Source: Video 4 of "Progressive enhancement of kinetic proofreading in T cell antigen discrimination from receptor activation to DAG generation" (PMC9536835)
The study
The authors use a light-gated immune receptor (zdk-CAR) in Jurkat T cells to ask how the binding lifetime of a ligand affects different steps of antigen signalling. The ligand, LOV2, sits on a supported lipid bilayer. It binds the receptor in the dark; blue light interrupts binding. ICAM-1 on the bilayer holds the cells down independently of light.

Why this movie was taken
It is part of testing live reporters with ICAM-1 adhesion. Jurkat cells express zdk-CAR and a reporter for the lipid diacylglycerol (DAG), apparently based on PKCθ C1 domains and labelled with the Halo dye JF549. One greyscale panel, seen by TIRF, which shows fluorescence close to the bilayer. Cells adhered for 5 min before the start. Strong blue light for 2 min alternates with 3 min of dark, described as two cycles; the top-left label gives the light status. The printed clock (MM:SS) runs from 00:00 to 06:59, about 2 s per frame. Scale bar 20 µm.

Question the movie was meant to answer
Does the DAG reporter signal at the cell footprints change when the blue light is switched, and if so how and how quickly?

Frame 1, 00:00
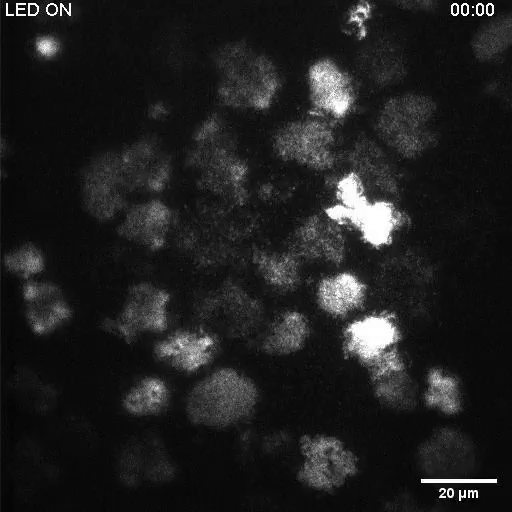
These Jurkat T cells sit on a bilayer that offers two handholds: ICAM-1, which binds the integrin LFA-1 whatever the light, and LOV2, which engages zdk-CAR only in the dark. In T cells generally, an engaged receptor is phosphorylated by Lck and recruits ZAP-70, which phosphorylates LAT; LAT gathers PLCγ1, which cleaves PIP2 into IP3 and DAG. DAG stays in the membrane, where C1 domains bind it, so DAG production should draw the reporter from the cytosol to the footprint. DAG kinases and other enzymes remove DAG, so the signal should fall once production stops. Switching the light therefore tests how closely DAG follows receptor occupancy.

The blue light is labelled on, but its 2 min have probably only just begun. In the study's companion LOV2 movie, run on the same schedule, LOV2 is still gathered under the cells at 00:00 and takes several seconds to leave. These cells are therefore probably still carrying DAG made during the adhesion period, and their broad footprints, about 10–20 µm across, may still be held by LOV2 as well as ICAM-1. The reporter is dim and diffuse in many footprints and patchy in others, either from local DAG or from uneven membrane contact. The large differences between cells probably reflect expression and closeness to the bilayer as much as DAG; the brightest are saturated and could hide a change. One frame cannot separate membrane-bound from nearby cytosolic reporter, so each cell must serve as its own baseline.

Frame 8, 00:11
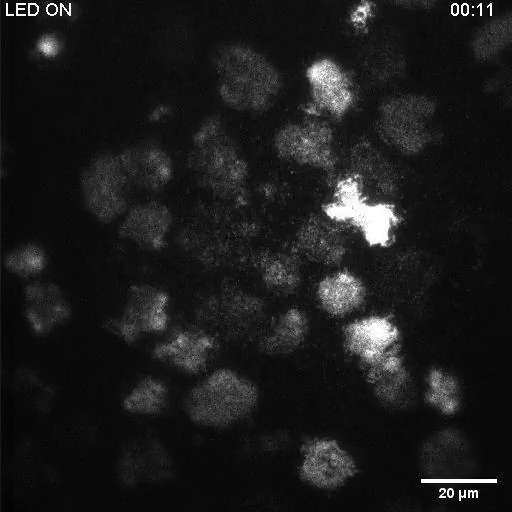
The cells are probably beginning to lose DAG at the bilayer-facing membrane: C1 reporter holds for about the first 5 s, then falls by roughly 15% across the population by 00:11, while most outlines barely move. Steady outlines make lost contact an unlikely cause of most of the fall. A short hold before the drop is what receptor release would give: zdk-CAR must let go of LOV2, phosphatases must quiet LAT and PLCγ1, and DAG kinases must consume the remaining DAG before reporter returns to the cytosol.

The loss is uneven. Several patchy cells, including one at the left edge, the ragged cell beside the large, evenly lit one, and the small cell at lower left, have already lost about 40% and their bright patches fade, whereas the large even cell has lost about a fifth and the left-hand bright footprint hardly anything. Fading patches fit DAG-bound reporter leaving, although local membrane movement could also shift it. JF549 bleaching could add to the decline but should start at once and affect cells more uniformly; recovery in the dark would be the stronger test.

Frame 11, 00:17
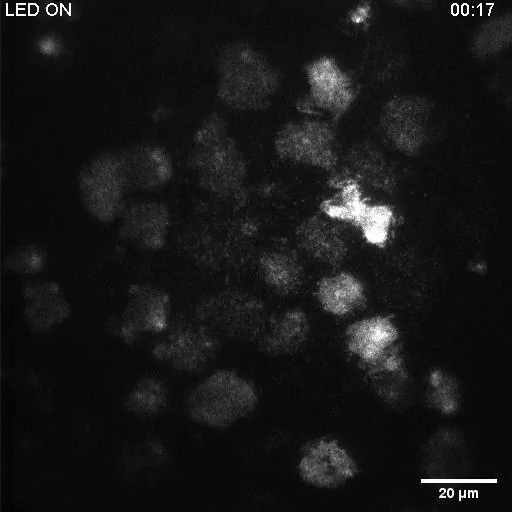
The footprints keep losing DAG reporter, and the loss now reaches the brightest cells: the merged bright pair, saturated before, shows internal texture, and the bright cell below it has also dimmed. In the patchy cell next to the large, even one, the bright patches sink into a dim footprint of nearly the same extent, and a cell at the left margin evens out in the same way. Loss of patches without retraction fits DAG being cleared where it had accumulated, leaving mostly nearby cytosolic reporter.

C1 domains probably exchange within seconds, so the decline likely tracks upstream signalling shutdown and DAG consumption rather than slow reporter release. Even the large even cell loses about a third of its signal in these 6 s, and the round cell at the bottom about a fifth. The left-hand bright footprint, by contrast, stays as bright as it began, which bleaching alone would not predict; its DAG removal may be slow, or its signal may be mostly cytosolic reporter held close to the bilayer.

Contact contributes in places: another left-edge cell shrinks to a small spot, while a new small spot appears at the far right, probably a membrane touching down.

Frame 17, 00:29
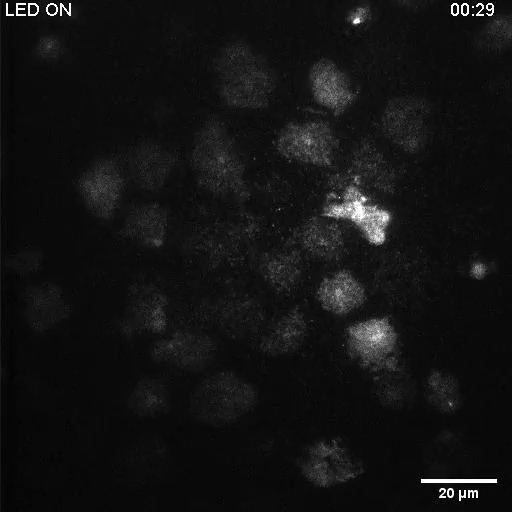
The cells are still losing DAG at the bilayer-facing membrane, and the decline is now general. The merged bright pair falls steadily and is mostly out of saturation. In the patchy cell beside the left-hand bright footprint, the C1 reporter patch is mostly gone within about 8 s, leaving a faint footprint. This fits continued DAG consumption with little new PLCγ1 output. The population has lost most of its excess signal by now, and half of that loss had come by about 00:17.

The left-hand bright footprint remains the exception, keeping most of its signal although its outline has begun to draw in, and the cell just above the merged pair also dims little in these 12 s. Such differences are not what bleaching alone would predict. A few cells keep a brighter centre, perhaps closer membrane contact or residual DAG.

Most outlines hold. The round bottom cell's footprint shrinks somewhat and becomes more ragged, and the faint cell at lower right nearly vanishes; both lose about half their signal, much as their neighbours do, so DAG loss could explain this as well as partial detachment. The small far-right spot brightens as its outline condenses, so local contact can raise signal even in blue light.

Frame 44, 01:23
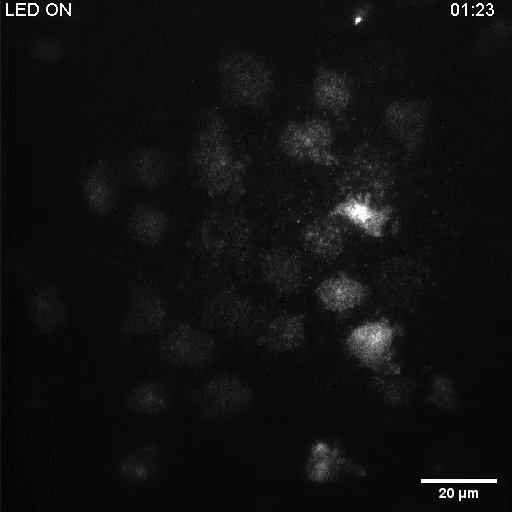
The cells approach a low-DAG state: after the quick early losses, most footprints change only slowly through the rest of this 54 s interval, staying dim, even and in place under blue light. This is what a new balance would look like, with little PLCγ1 output and DAG largely consumed, so that mostly cytosolic reporter near the membrane remains. The cell below the merged pair and its brighter lower neighbour fade little, which again argues against bleaching as the main cause.

The left-hand bright footprint is the last to give up its reporter: it falls by nearly half between about 00:33 and 00:45, some 20 s after most cells, and shrinks as it does so. Slow DAG removal or gradual lifting from the bilayer could both explain that.

The remaining large changes follow cell shape. The merged pair pulls in its ragged upper projections while its centre brightens by about 00:57; the ragged bottom cell dims, then condenses by about 00:55 into a footprint about half its former area and much brighter, so it was remodelling its contact rather than simply detaching. Both gains, without a light change, probably reflect closer or thicker contact, though local DAG is possible. The far-right spot disappears by about 00:47, and a faint new footprint appears at lower left.

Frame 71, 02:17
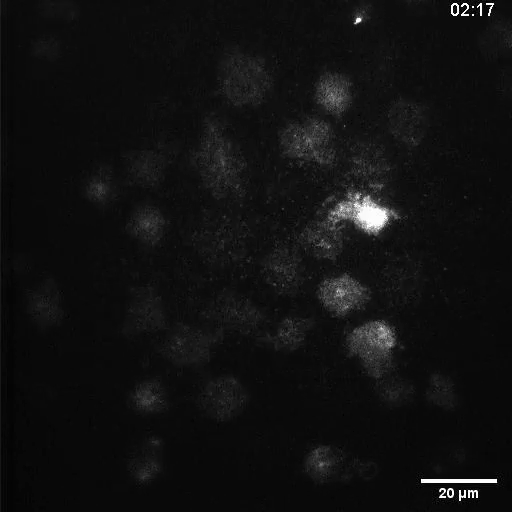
The receptors can now start to rebind: the light goes off between 01:59 and 02:01, so LOV2 begins returning to its binding state. After about 16–18 s of darkness the cells show no general DAG response; most footprints keep the low, even C1 reporter signal they had under light. A lag is expected, because dark reversion of this LOV2 is slow; with the same receptor, occupancy and DAG both rose around 30 s after blue light was removed (PMC6488292). Bound receptors must then rebuild phosphorylation, LAT assembly and PLCγ1 activity. Slight brightening in the small upper cell, one left-hand cell and the edge of the lower bright cell could be first responses, but is too small and scattered to tell.

The largest gain cannot be dark-triggered: the merged pair dims until about 01:43, then brightens to saturation by 01:59, still in blue light, as it compacts, and holds level once the light goes off. A small lower-left cell also flares, peaking around 01:51, and fades by about 02:03. Both probably reflect changing contact, though light-independent DAG bursts are possible. The bottom cell dims and rounds up.

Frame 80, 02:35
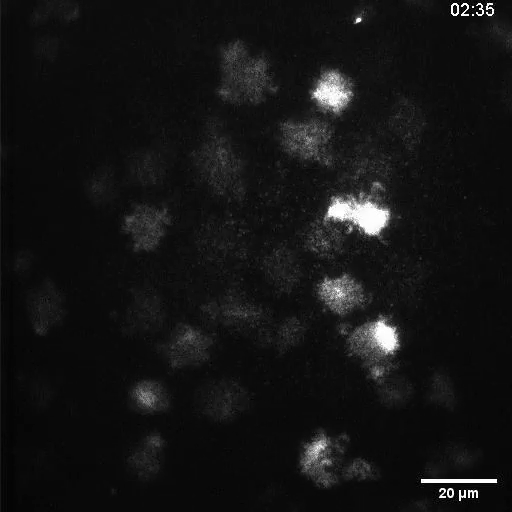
The cells are now restarting DAG production, roughly 16–36 s into darkness: C1 reporter climbs clearly in about half of the footprints by the end of the interval, as expected if LOV2 has recovered enough to re-engage some zdk-CAR and PLCγ1 is active again. Bleaching cannot produce this gain, so it supports real DAG loss during the light.

Onset varies between cells. In the lower bright cell, one edge builds from about 02:21 and saturates by 02:29, while the rest of its footprint stays moderate, suggesting that signalling starts locally. The small upper cell creeps up, then about doubles between 02:31 and 02:35 with little change in area, which favours DAG over contact, and the cell below the merged pair begins the same climb from about 02:33. The small upper and lower bright cells both gave slight hints by 02:17, which now look like early responses.

Elsewhere, cells also spread: a left-hand cell and the large upper one push out ragged edges, and the bottom cell re-expands unevenly. Receptor-driven actin probably contributes, so new contact adds to their signal. The merged pair's second lobe saturates too, but its earlier gain in light makes it ambiguous. The other half of the cells remain dim.

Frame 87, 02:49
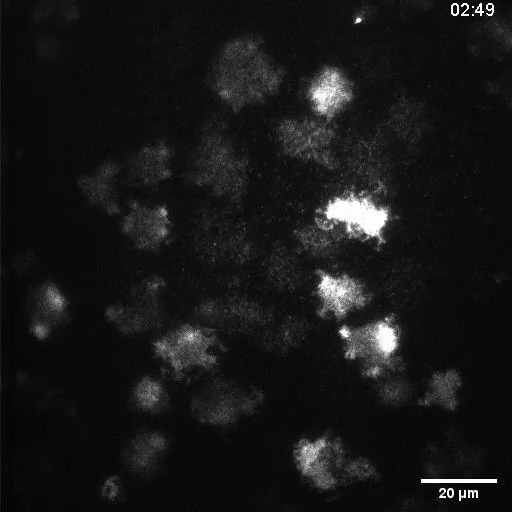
The DAG response is spreading to more cells, about 35–49 s into darkness, as LOV2 recovery probably lets more receptors rebind; roughly three quarters of the footprints have now begun to rise. Several cells that had seemed unresponsive were only late: the left-edge cell brightens from about 02:39 and builds two foci, while two faint upper-left cells and a small lower-right cell gain signal mainly after 02:43. The spread in onset probably reflects differences in receptor number, contact or signalling threshold.

The cell below the merged pair makes the clearest gain, more than doubling between about 02:33 and 02:41 in a footprint of nearly the same size, which favours DAG over contact; only then does it push out small edge projections. In others spreading accompanies the gain: the ragged left-hand cell above the small lower-left footprint brightens while extending protrusions, as expected if receptor signalling drives actin through Vav and WAVE. Its central gain favours DAG, but fresh contact probably adds signal at the edges, and more so in the faint cells.

The small upper cell levels off after about 02:39 and widens, suggesting production and removal are nearing balance there. The lower bright cell still climbs, keeping its saturated patch and building a second focus at the opposite edge. Some faint central cells still do not respond.

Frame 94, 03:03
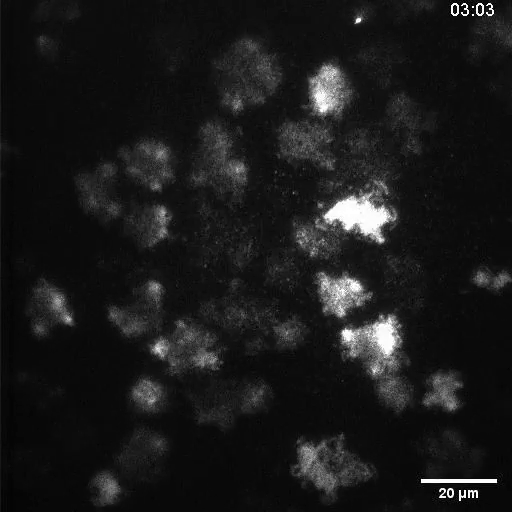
The population is climbing steeply about 49–63 s into darkness: roughly three quarters of the cells have now passed half of their eventual rise, against fewer than half at 02:49. One of the unresponsive central cells, left of the lower bright cell, gains C1 reporter, mainly after about 02:59, and the faint cells at upper left and the small lower-right cell keep rising. A few others remain dim, perhaps with few receptors or poor contact.

DAG now seems increasingly local within cells. The ragged left-hand cell above the small lower-left footprint loses its central brightness and builds foci at opposite edges, and its neighbour above brightens most at one lobe; the two-lobed upper-central cell does likewise. Uneven PLCγ1 activity with local DAG removal could produce this, though ruffling and shifting contact could too. The lower bright cell, however, fills in around its saturated patch.

Contact clearly drives some changes: a paired footprint appears at the far right from about 02:53, and a small ring in the lower-left corner fills and widens. The bottom cell's footprint grows by about half and dims in proportion, so spreading can spread out a fixed signal rather than raise it.

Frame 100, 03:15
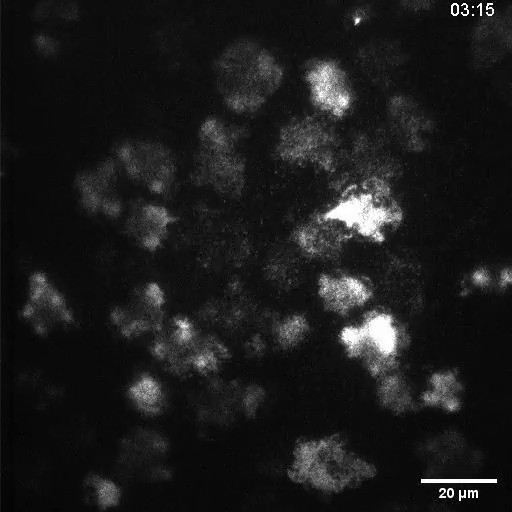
The DAG response is shifting from recruiting cells to redistributing signal within them, about 63–75 s into darkness. The population has reached roughly nine tenths of its dark plateau and few new responders appear, so production and removal may be nearing balance, but gains continue locally. In the lower bright cell, the saturated patch grows toward the second focus until the two nearly merge, and the late responder to its left keeps brightening within a compact footprint.

Foci elsewhere are short-lived. The ragged left-hand cell loses its outer-edge focus and forms one on its upper lobe, while an upper-central, two-lobed cell dims at its lower lobe and brightens at the upper. Because DAG diffuses within membranes, and looked roughly diffuse in earlier work with this receptor (PMC6488292), a sharp focus probably needs continued local PLCγ1 output, but moving ruffles could also carry the reporter into TIRF range.

The actin edge is clearly active: the left-edge cell extends lobes as its foci dim, and the merged pair's ruffles reach farther out. The bottom cell evens out as it spreads, diluting its earlier bright side.

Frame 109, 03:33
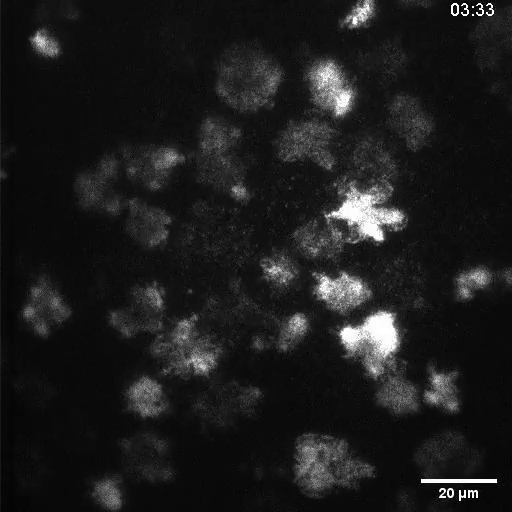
The cells add only a few late DAG responders about 75–93 s into darkness, while the population as a whole stays near its plateau. The faint cell between the merged pair and the lower bright cell gains C1 reporter from about 03:21, building a bright centre within its existing footprint; this favours DAG, though closer central contact could add. Receptor loading is probably still under way: in the study's companion LOV2 movie, LOV2 under the cells is only about half back at this point of the dark period. Such delays may therefore reflect receptor occupancy still rising past a threshold, as well as few receptors or poor bilayer contact.

Earlier responders keep relocating their signal. The small upper cell concentrates it at its lower edge, the two-lobed cell evens out but forms a small focus at its lower tip, and the large round cell loses its bright rim. In the lower bright cell, the two saturated patches have joined.

At the top margin, a tiny spot expands into a broad bright footprint, and the small cell at the upper-left corner brightens from near nothing over the same period; new contact probably contributes heavily to both.

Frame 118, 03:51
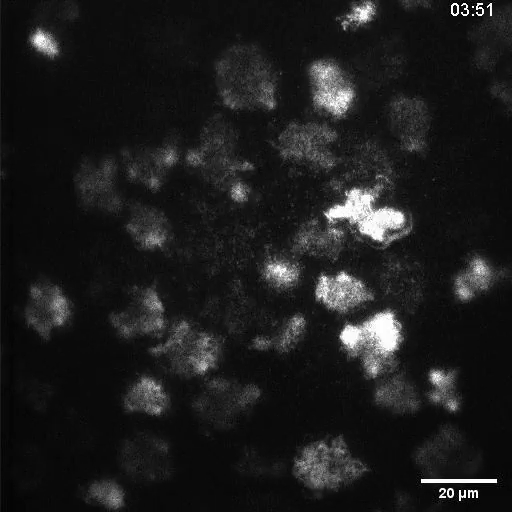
The population looks close to a plateau about 93–111 s into darkness: few new DAG responders appear and the brightest cells stay bright, so receptor-driven production is probably near balance with removal. A few late cells still climb. The faint cell between the merged pair and the lower bright cell strengthens its C1 reporter centre as its footprint grows more compact, so DAG and closer contact could both contribute, and the corner cell at upper left and the far-right pair also keep gaining, there probably with growing contact.

Elsewhere the signal moves within cells. The small upper cell's sharp lower focus broadens, as expected if local PLCγ1 output eases and DAG diffuses away. The large round cell and one left-hand cell instead gain brighter lower edges, while the two-lobed cell's upper lobe dims as its lower-tip focus peaks around 03:43. The late responder left of the lower bright cell also fades as it stretches out, so some gains are transient even in darkness.

The merged pair pulls in ragged projections while one lobe advances a smooth, thin-rimmed sheet, probably an actin-driven lamellipodium; saturation hides DAG changes in its core.

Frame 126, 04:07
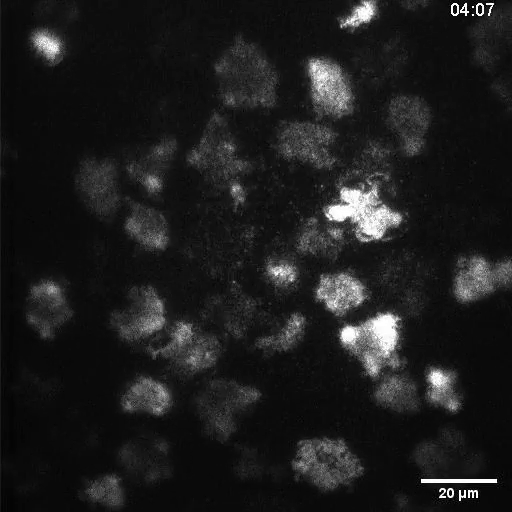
The DAG response stays near its plateau roughly 111–127 s into darkness, with no sign of a population-wide fall, while individual foci come and go. The small upper cell disperses its lower focus over about 10 s, ending evenly lit with a slightly brighter upper edge while its footprint changes little. Fading of the local PLCγ1 source followed by DAG diffusion would do this. The large round cell likewise loses its lower-edge spots, and the compact late responder between the merged pair and the lower bright cell dims, so its gain is partly reversing. In the lower bright cell, saturation retreats from between its two patches. The small lower-right cell goes the other way: its upper lobe brightens to near saturation by about 03:55 and stays so to the end of the interval, which probably means sustained local PLCγ1 output, though closer contact there could add.

Contact still changes too. The merged pair's smooth sheet folds back into ragged ruffles as that lobe drops partly out of saturation, so the advance was short-lived. The far-right pair instead fills in and spreads together, mostly after 03:57. New contact could explain much of that gain, with receptor-driven DAG possibly adding to it.

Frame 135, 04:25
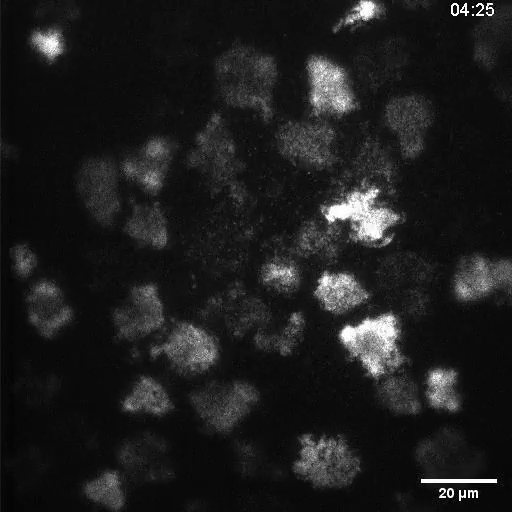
The cells hold their DAG plateau at about 127–145 s into darkness, but each keeps remodelling where its DAG sits, so the steady population level seems to be an average over local gains and losses. In the lower bright cell, the saturated patches shrink while C1 reporter stays high along its upper edge, and the small lower-right cell begins to even out its upper focus late, around 04:21–04:25. The two-lobed cell loses its lower-tip focus by about 04:17. Easing local PLCγ1 output with DAG diffusion and removal would explain these losses, though membrane lifting could add.

Other cells gain. The small three-lobed cell at upper left spreads its single lower focus into several bright lobes from about 04:17, and the ragged left-hand cell fills in evenly as its ragged side draws in, so closer contact may contribute there. The large cell near the bottom, even and slow to recover, is also brightening, and has now regained rather more than half of the signal it began with. A new footprint at the left margin, from about 04:17, is probably a cell touching down. The merged pair retracts its upper ruffles and partly desaturates.

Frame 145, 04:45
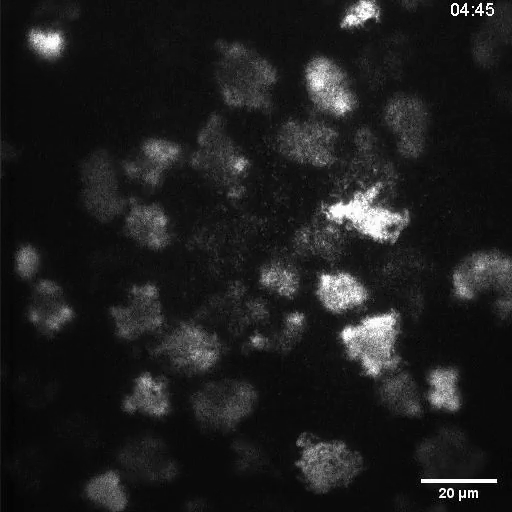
The cells hold their DAG plateau about 145–165 s into darkness, but new local bursts are still starting. The two-lobed upper-central cell, which had lost its lower-tip focus, builds a new C1 reporter focus at one side between about 04:33 and 04:43, within a nearly unchanged footprint. The same cell has thus fired at separate sites in turn. Localised PLCγ1 output would explain this, though the membrane could be pressing closer there. The late responder left of the lower bright cell, which had faded, recovers as two foci at opposite ends while its middle dims, so its loss did not end signalling. The small upper cell also regains brighter ends as its outline rounds off.

Others lose signal: the ragged left-hand cell dims over the first 10 s, and the three-lobed cell loses its lower focus as its upper lobe broadens. This turnover without a light change fits asynchronous local production and removal.

Contact contributes elsewhere: the far-right pair reshapes into a crescent, and the merged pair's curled ruffle folds in as one lobe extends.

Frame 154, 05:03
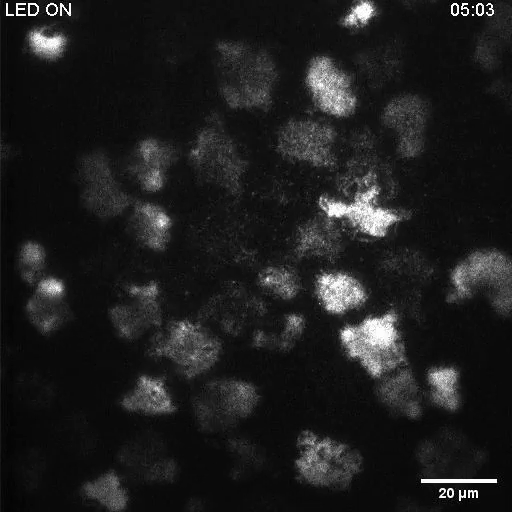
The cells are meeting blue light again: it returns between 04:59 and 05:01, and within about 2–4 s there is no population-wide loss of DAG reporter. Light should stop LOV2 binding almost at once, but existing phosphorylation and LAT–PLCγ1 assemblies must be dismantled and DAG consumed, so a short lag is expected.

Local bursts begun in the dark are still playing out. The left-edge cell builds a sharp upper focus by 04:57, which goes on strengthening to 05:03, while the lower bright cell's saturated patch grows from about 04:57 and is strongest at 05:03, a gain probably reflecting residual PLCγ1 output or closer contact. The cell below the three-lobed one also brightens at one side.

Not all early losses belong to the light. The two-lobed upper-central cell's side focus fades through 04:47–04:53 and is nearly gone by 04:59, still in darkness, so this burst lasted only about 20–25 s. The small upper cell evens out within a steady outline, probably as DAG diffuses, and the merged pair's right lobe narrows.

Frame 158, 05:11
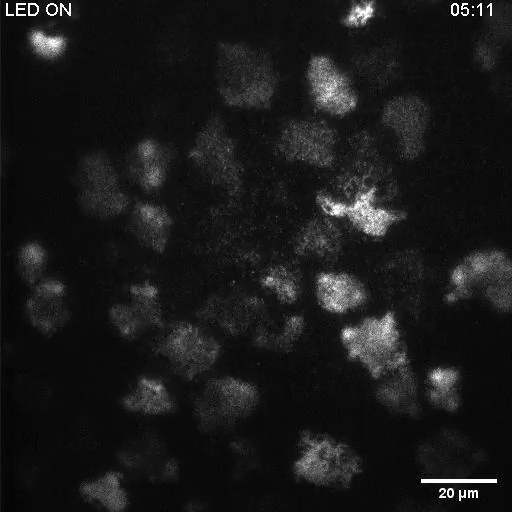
The cells are now losing DAG together, about 3–11 s after blue light returned, as expected once zdk-CAR is released from LOV2 and PLCγ1 loses its upstream drive. Signal holds to about 05:05 and has fallen by about a quarter by 05:11. Single bursts also ended in the dark, but here C1 reporter falls in many cells at once while most outlines hold, which favours DAG clearance over detachment and is too abrupt for bleaching alone.

Foci go first. The lower bright cell's saturated patch, still strongest at 05:03, sinks into an almost even footprint by about 05:09; the left-edge cell's upper focus and the bright side of the cell below the three-lobed one fade equally fast. Diffusion probably helps flatten these peaks, but the cells' overall dimming also requires removal. The small upper cell and the cell below the merged pair decline more gradually, and the pair comes partly out of saturation.

A few small spots persist or appear, including at the far-right pair's edge, probably from membrane contact or residual DAG.

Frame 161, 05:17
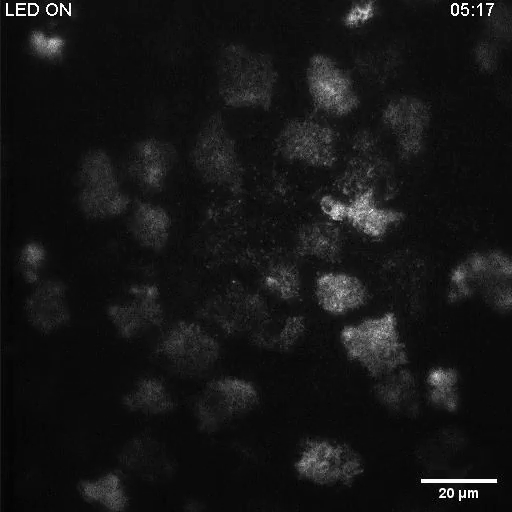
The cells keep clearing DAG about 11–17 s after blue light returned, and the loss is now nearly population-wide. C1 reporter falls in dim and bright footprints alike, the typical cell passing its half-way point at about 05:13–05:15, while most outlines stay put, so ICAM-1 adhesion is probably outlasting the receptor signal. The hold of a few seconds and the half-time of about 13–15 s closely match the first light period, so the same process probably drove both: PLCγ1 output stops and DAG kinases consume what remains.

The remaining foci are sinking too. The left-edge cell's upper focus disappears into an even footprint, the small bright corner of the lower bright cell fades by 05:17, and the far-right pair loses its small edge spot. The small lower-right cell keeps its upper focus, only somewhat dimmer, perhaps from closer contact or slower DAG removal.

The left-hand bright footprint at upper left barely dims, just as it lagged in the first light period, so its slow loss looks like a property of that cell. The bottom cell draws in its upper fringe, and the merged pair, still bright, curls its left lobe into a ring, so its membrane keeps remodelling.

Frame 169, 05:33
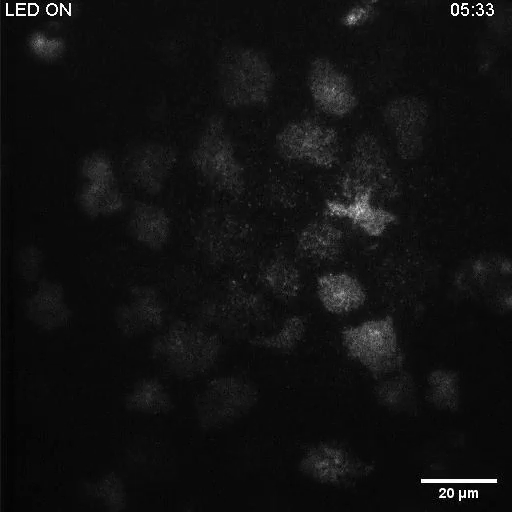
The cells are finishing DAG clearance and nearing the low state of the first light period: C1 reporter falls clearly until about 05:27, then changes little in most footprints, some 26–34 s after blue light returned. Little PLCγ1 output and DAG largely consumed would explain this levelling off.

The last foci go. The small lower-right cell's upper focus sinks into an even, dim footprint by about 05:27, which favours delayed DAG removal over the closer contact I also suggested. The lower bright cell and the cell below the merged pair each lose about a third of their signal, mostly by 05:25, and then level off evenly lit and moderately bright; both probably retain mostly cytosolic reporter near the membrane.

In others, contact may be failing too: the far-right pair's crescent drops away mainly between 05:17 and 05:25, leaving scattered spots, and the left-edge and bottom-left cells nearly vanish. Losing receptor bonds may loosen weakly adhered cells, though DAG loss alone could dim them. The merged pair's ring collapses by about 05:23 into a narrow arm. The left-hand bright footprint at upper left still holds most of its signal while it begins to narrow.

